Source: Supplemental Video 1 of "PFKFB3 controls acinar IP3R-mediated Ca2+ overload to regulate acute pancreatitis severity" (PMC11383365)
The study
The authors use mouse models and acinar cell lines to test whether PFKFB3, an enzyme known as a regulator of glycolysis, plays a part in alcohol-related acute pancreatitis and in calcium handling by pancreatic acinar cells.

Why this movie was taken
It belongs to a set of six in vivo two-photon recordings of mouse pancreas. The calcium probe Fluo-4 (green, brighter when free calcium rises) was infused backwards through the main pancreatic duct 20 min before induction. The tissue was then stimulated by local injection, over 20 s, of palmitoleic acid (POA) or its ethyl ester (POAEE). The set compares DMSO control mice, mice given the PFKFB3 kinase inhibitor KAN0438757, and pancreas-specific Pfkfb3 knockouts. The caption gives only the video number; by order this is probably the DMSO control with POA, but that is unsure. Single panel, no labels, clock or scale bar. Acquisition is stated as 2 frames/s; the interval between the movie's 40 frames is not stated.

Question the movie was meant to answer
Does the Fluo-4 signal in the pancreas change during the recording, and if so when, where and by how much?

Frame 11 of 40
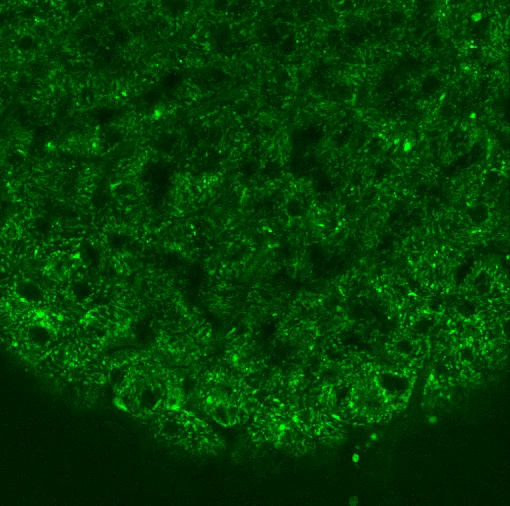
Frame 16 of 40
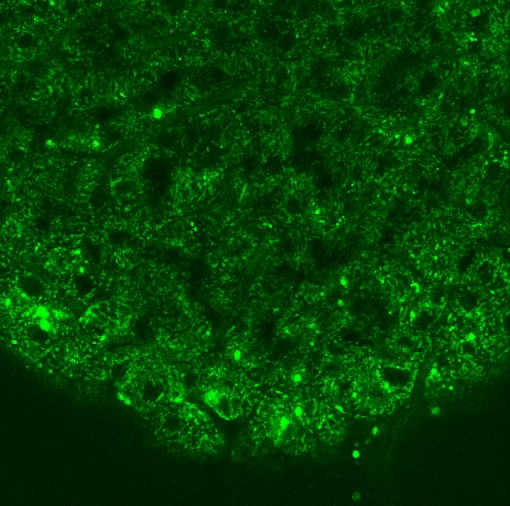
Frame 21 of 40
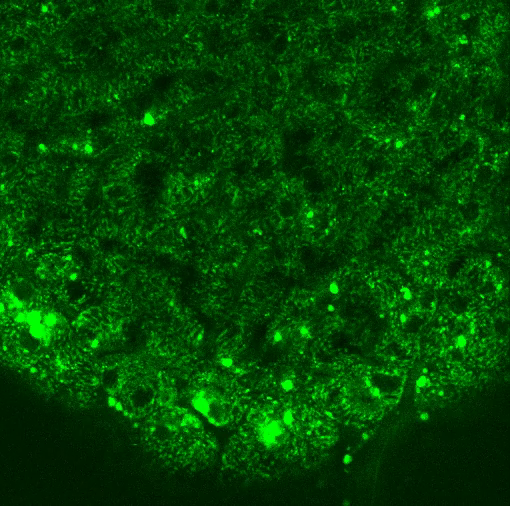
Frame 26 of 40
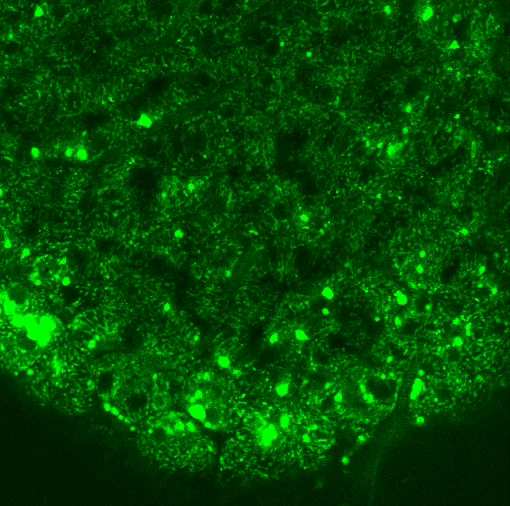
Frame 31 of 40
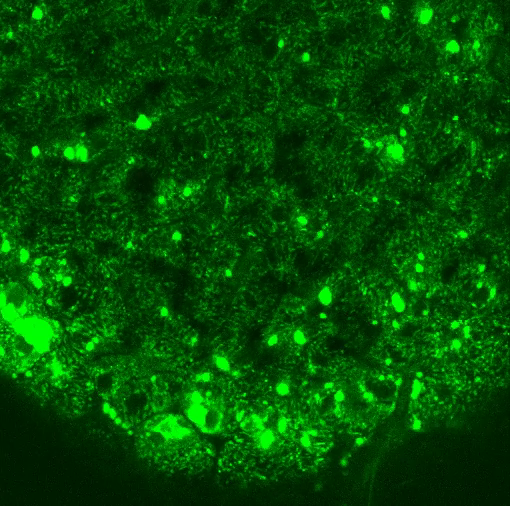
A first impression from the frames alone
Fluo-4 accumulates at fixed, isolated seed sites that grow without spiking, recovering or recruiting neighbours. Seen: compact foci switch on at different times, stay at the same tissue positions and mostly enlarge, while cytoplasm a short distance away stays granular and only slowly brightens. An isolated deep focus is already clear by frame 11, about when the flank foci start, and a separate group grows in the far deep corner from about frame 18. Established: secretagogue spikes recover, and coupled acinar cells often share calcium signals. Inference: a free cytosolic rise should diffuse and spread. Fixed, ratchet-like sites suggest a retaining compartment (lumen, endocytic vacuole, lipid-rich body) or a threshold failure restricted to one apical domain. The scattered onset also argues against a simple front moving inward from the margin.

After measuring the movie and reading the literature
Bright pancreas spots grow steadily without recovering
In four recordings of living mouse pancreas given a toxic fatty acid or its ester, calcium-dye spots at fixed places grow and merge and almost never dim, but growth is already under way before the marked stimulus time, so laser injury cannot be separated from a true calcium response.

Pancreatic acinar cells poisoned by fatty acids are known to lose calcium control. The question was whether in living tissue this begins at fixed isolated sites that grow without spiking, recovering or recruiting neighbours.

What cannot be tested comes first. There is no vehicle-only movie, no second sensor and no dye for lumen, lipid or cell death. The cause of the spots is therefore inferred.

Fixed sites without recovery are well supported. The tissue drifts 20 pixels and jumps 8.5 between frames 20 and 21. After registration 78 sites are bright at the end, and 0 of 276 sampled site-frames went dark. Six sites show dips, mostly noise at specks before growth; the test finds at least 90% of added transients. Over half of the foci clip, and frames are 2 s apart, so late or brief spikes could be missed.

Isolation is only partly supported. Neighbouring onsets look independent in the main movie but not in the POAEE movie. New foci arise nearer old ones than chance, even after matching for brightness in two of four movies. Thirteen large components hold 76% of the bright area; 12 held several spots at some time, and two fill cell-like areas around a dark hole. A retaining compartment may suit the small foci but not those two.

The pattern repeats in three of five other movies and is missing from both knockout movies, whose tissue and brightness differ.

I favour a sustained injury signal, because fatty acids and their esters cause lasting calcium rises and death in isolated acinar cells. The main evidence against it is timing. Figure 5 marks the stimulus at 20 s, yet foci were growing earlier in all four responding movies, and growth does not speed up at the mark. The mark may be the end of the 20 s injection, or scanning itself may contribute: repeated scanning of unstained tissue makes spots that multiply and enlarge. The flat pre-stimulus trace in the supplement argues against this but lasts only 20 s.

The paper pictures the foci and plots mean signal without analysing them. Its abrupt 40 s rise coincides with the tissue jump. Fixed regions show a similar rise and registered regions a smoother one, so motion probably contributes.

Sustained overload is known; fixed, merging spots in living pancreas are a new case at most. A vehicle-only recording at the same laser power, with a genetic sensor and luminal dye, would decide.

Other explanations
(a) Laser-caused or laser-assisted damage, about 30%. FOR: repeated multiphoton scanning of unstained tissue makes fluorescent spots that grow in number and size, spreading to cytoplasm with the nucleus spared (PMC4208781); here growth precedes the arrow and starts at the brightest specks. AGAINST: absent in both cKO movies; Figure S15A shows flat WT signal, but only for 20 s. Laser power was not found. (b) Retaining compartment (lumen, endocytic vacuole, lipid-rich body), about 20%, for the small foci. FOR: median diameter 5.2 um, fixed, compact; vacuoles over 2.5 and up to 12 um are known (PMC6023832); only 2 of 13 large main components show cell-like filling. AGAINST: those two hold about half the bright area; no marker. (c) Foci moving into focus, about 5%: videos 2 and 4 moved under 4 px with recognisable texture and still show growing foci; no z-stack. (d) Display rescaling: dark level 25 to 28 grey, too small to explain it.

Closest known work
Nearest: PMC4112447 (opened, passages): Fluo-4 in isolated acinar cells, transient or sustained rises and necrosis with ethanol/POA; same sustained overload, but in vitro and whole-cell. Left as new: fixed, merging, non-recovering spots followed over time in living pancreas. PMC11383365 (opened): same data; foci pictured, dynamics not described. PMC8289871 (opened, passages): POA overload in isolated cells, no spatial pattern seen in the passages. PMC4208781 (opened, passages): multiplying bright spots from scanning alone; similar look, other tissues, generally more scans. PMC6023832 (opened, passages): giant endocytic vacuoles; overlapping size, other stimuli and dyes. PMC6203801 (opened, passages): two-photon calcium in pancreas with a genetic sensor; signals start apically or basally and travel across the cell, unlike these fixed spots. PMC10952723: seen in search only.

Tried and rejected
Unregistered traces (motion jumps). Simple front from the margin: not supported in the main movie. One seed per cell: rejected, 12 of 13 large main components held several spots. Whole-cell filling as the general rule: rejected, clear in 2 of 13. Pre/post-arrow single slopes hid the pre-arrow acceleration in the main movie, so windowed rates are used. Radial kymographs were mis-centred and not used. KAN vs DMSO growth per focus: end-selected ROIs gain about equally (2.5-2.7 fold), but selection and one movie per group prevent a claim.

